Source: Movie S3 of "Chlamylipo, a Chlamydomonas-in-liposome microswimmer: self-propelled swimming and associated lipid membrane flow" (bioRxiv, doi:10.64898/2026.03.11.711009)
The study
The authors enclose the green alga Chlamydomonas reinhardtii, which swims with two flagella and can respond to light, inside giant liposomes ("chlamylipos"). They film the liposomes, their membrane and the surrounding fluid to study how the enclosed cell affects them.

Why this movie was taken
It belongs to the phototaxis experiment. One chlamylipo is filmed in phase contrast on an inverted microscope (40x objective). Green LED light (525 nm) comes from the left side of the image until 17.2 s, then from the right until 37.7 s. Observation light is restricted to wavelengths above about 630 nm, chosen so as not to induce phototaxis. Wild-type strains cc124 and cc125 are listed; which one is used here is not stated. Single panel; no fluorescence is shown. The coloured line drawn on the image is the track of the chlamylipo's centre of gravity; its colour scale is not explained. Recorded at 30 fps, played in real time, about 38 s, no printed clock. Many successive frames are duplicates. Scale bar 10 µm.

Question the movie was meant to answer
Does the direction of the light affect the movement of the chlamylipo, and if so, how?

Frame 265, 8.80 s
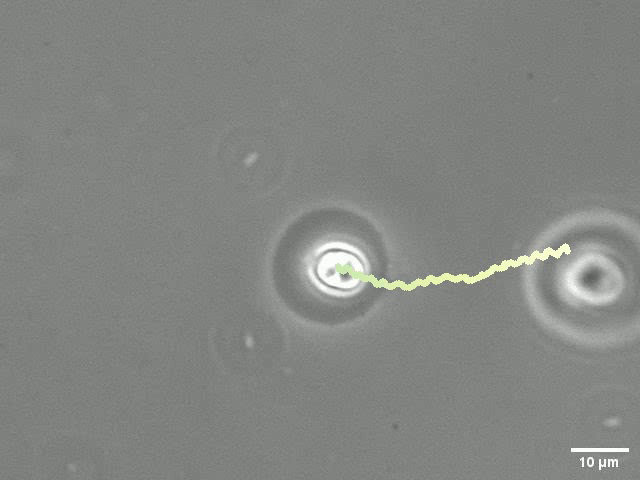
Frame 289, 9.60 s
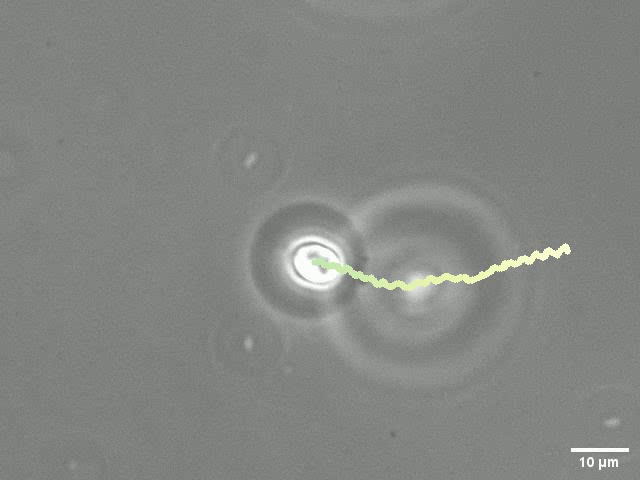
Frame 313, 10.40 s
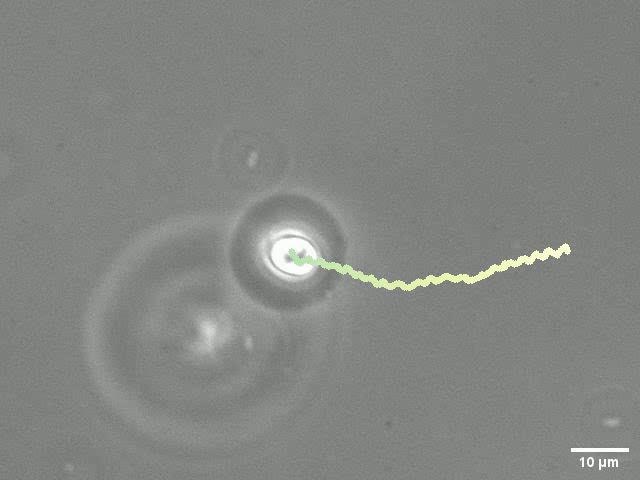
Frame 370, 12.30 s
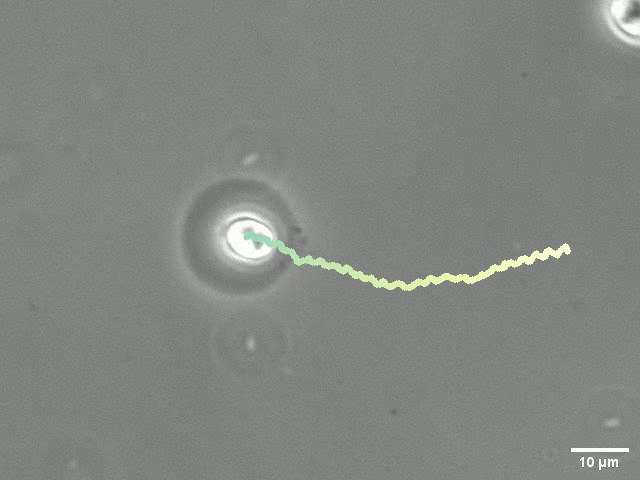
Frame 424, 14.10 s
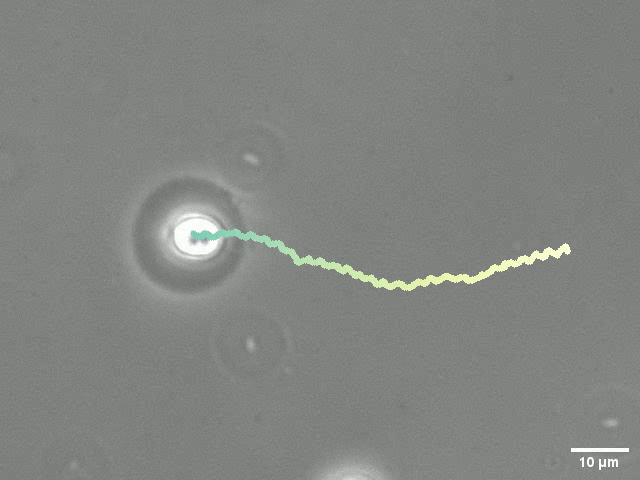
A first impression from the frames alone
Rim specks may circle the travel axis with one handedness, as if the rear membrane or fluid were twisted by the rolling cell. Frames and notes: followed specks mostly slide in the same image sense on both legs, down the right-hand rear on the way out and up the left-hand rear on the way back (33.0-34.4 and 35.8-37.7 s). If they pass on the same face of the vesicle, reversing the travel direction preserves one handedness about the travel axis. Established: Chlamydomonas rolls with a fixed handedness. A rigid sphere with no external torque cannot keep rotating in viscous fluid. Inference: the cell body may twist the rear surface in its roll sense while the flagella twist the front the other way, giving zero net torque through a fluid membrane. One spot staying put while another slid by already argues against a rigid turning shell. In-plane circulation and loosely held particles are not excluded.

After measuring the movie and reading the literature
Marks on a swimming liposome circle one way
Marks on the rear of a liposome driven by the alga inside it mostly creep round in one fixed sense, and in one other liposome, where the turning flow could be timed, the rear marks creep with that flow while one large mark nearer the front creeps against it.

What would decide the cause was not available: no domain near the front pole was tracked, roll sense was not measured in the main movie, and the paralysed-cell movie was not opened.

A Chlamydomonas rolls as it swims. Inside a liposome it is wrapped in a fluid skin, which might be left behind, dragged round or twisted. In the phototaxis movie, dark specks on the trailing rim slide clockwise on screen on both legs: 21 of 23 tracks in the reader's window, and 15 of 16 two-second blocks. Over the whole movie it is 24 of 31, because the first 4 s are mixed. Heading turns the other way on the return, so steering does not explain it. The observation stands, but the specks hug the rim rather than follow a chord, so circling of the travel axis is not proven here. Later legs of the same liposome agree only weakly.

Lipid-domain movies allow a better test. In S12, 6 of 6 rear tracks drift one way. The flagellar flow pattern sweeps past each domain twice per cell turn, so loop timing reveals its direction on that domain's own face. In 6 of 6 rear pairs the pattern moves the way the domains drift: the rear co-rotates. One large domain nearer the front moves oppositely on the same face, and loops faster, as a counter-rotating mark should. In S13, 13 of 13 tracks drift one way, 11 clear of the reference drift, and 21 of 28 phase pairs agree, but loop frequency points the other way. Co-rotation is therefore claimed for S12 alone.

The first reader proposed that the body twists the rear and the flagella the front. The signs in S12 fit, but a twist is not required. Tracers in the authors' own two-force model, turned with the cell under no net torque, drift with the roll far back and against it at the equator. The drift flips when roll reverses and vanishes without it. At the measured rear latitude the model runs from about zero to 0.15 rev/s depending on force; the measured value is about 0.11. I prefer drift at about even odds; twist remains open.

The paper plots trajectories containing the S12 drift but analyses flow in the cell's frame and says flows needed for rotation could not be detected. Fig. 2, the still version of this movie, was not opened. Five searches found no report of the effect. Next: track domains near the front pole at known focal depth, with pf18 as control.

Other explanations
1. Mean twist: body drags the rear with its roll, flagella push the front the other way (first reader's idea). About 25%, and may add to the drift. For: S12 rear co-rotates (6 of 6 tracks) and 1 of 1 large front/equatorial domain counter-rotates. Against: torque-free drift gives the same signs, so twist is not needed; not excluded. Deciding test: a far-forward domain goes WITH the roll if drift, AGAINST if twist; not available.
2. In-plane circulation, e.g. from a nearby wall. About 15% for the main movie. For: specks hug the rim. Against: S12 rear paths are bowed in the same way and fit a latitude circle tilted 24 deg (rms 2.4 px) far better than the rim (7.9), but only slightly better than a flat chord (3.1). Tilt was not measured in the main movie.
3. Steering or whole-liposome turning. Under 5%: on the return leg heading turns opposite to the specks, and neighbouring specks move at different rates.
4. Tracking, overlay or sampling artefact. About 5%: overlay masked, specks visible by eye, similar drift in S12 and S13 at 150 fps.

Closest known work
PMC13333194 (opened, passages; published version of the source) is nearest. Same: same movies, four-vortex flow, its turning with the cell, and the force model. Left as new: net azimuthal drift of marks in the lab frame, its opposite sense at rear (6 tracks) and equator (one clear domain) in S12, and a torque-free drift account. 
PMC7617974 (opened, passages): nonplanar beating causes Chlamydomonas axial rotation under torque-free balance; free cells, no membrane. 
PMC12931262 (opening of abstract only): magnetically rotated particle in a vesicle drives membrane slip; externally driven. 
PMC8860840 (opening of abstract only): theory of a squirmer in a drop with external torque. 
PMC9407364 (opening of abstract only): bacteria in vesicles propel through membrane tubes. 
Stokes drift in a travelling flow is textbook physics (established knowledge).

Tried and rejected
Front-half correlation as a negative control: too few specks to interpret. Correlation at 0.6 s lag in the main movie: weak (0.03 out, 0.12 back); a subsampled main-movie control for S4 was set up but not computed. The automatic S12 linker lost the fast front domain, so a guided tracker was used. A model run with added, uncompensated oblique force spun the whole sphere at about -2.7 rev/s and was discarded as unphysical. The model uses my own smoothing cutoff; a stronger cutoff kept the signs but gave -0.014 rev/s in the -30 to -10 deg bin.

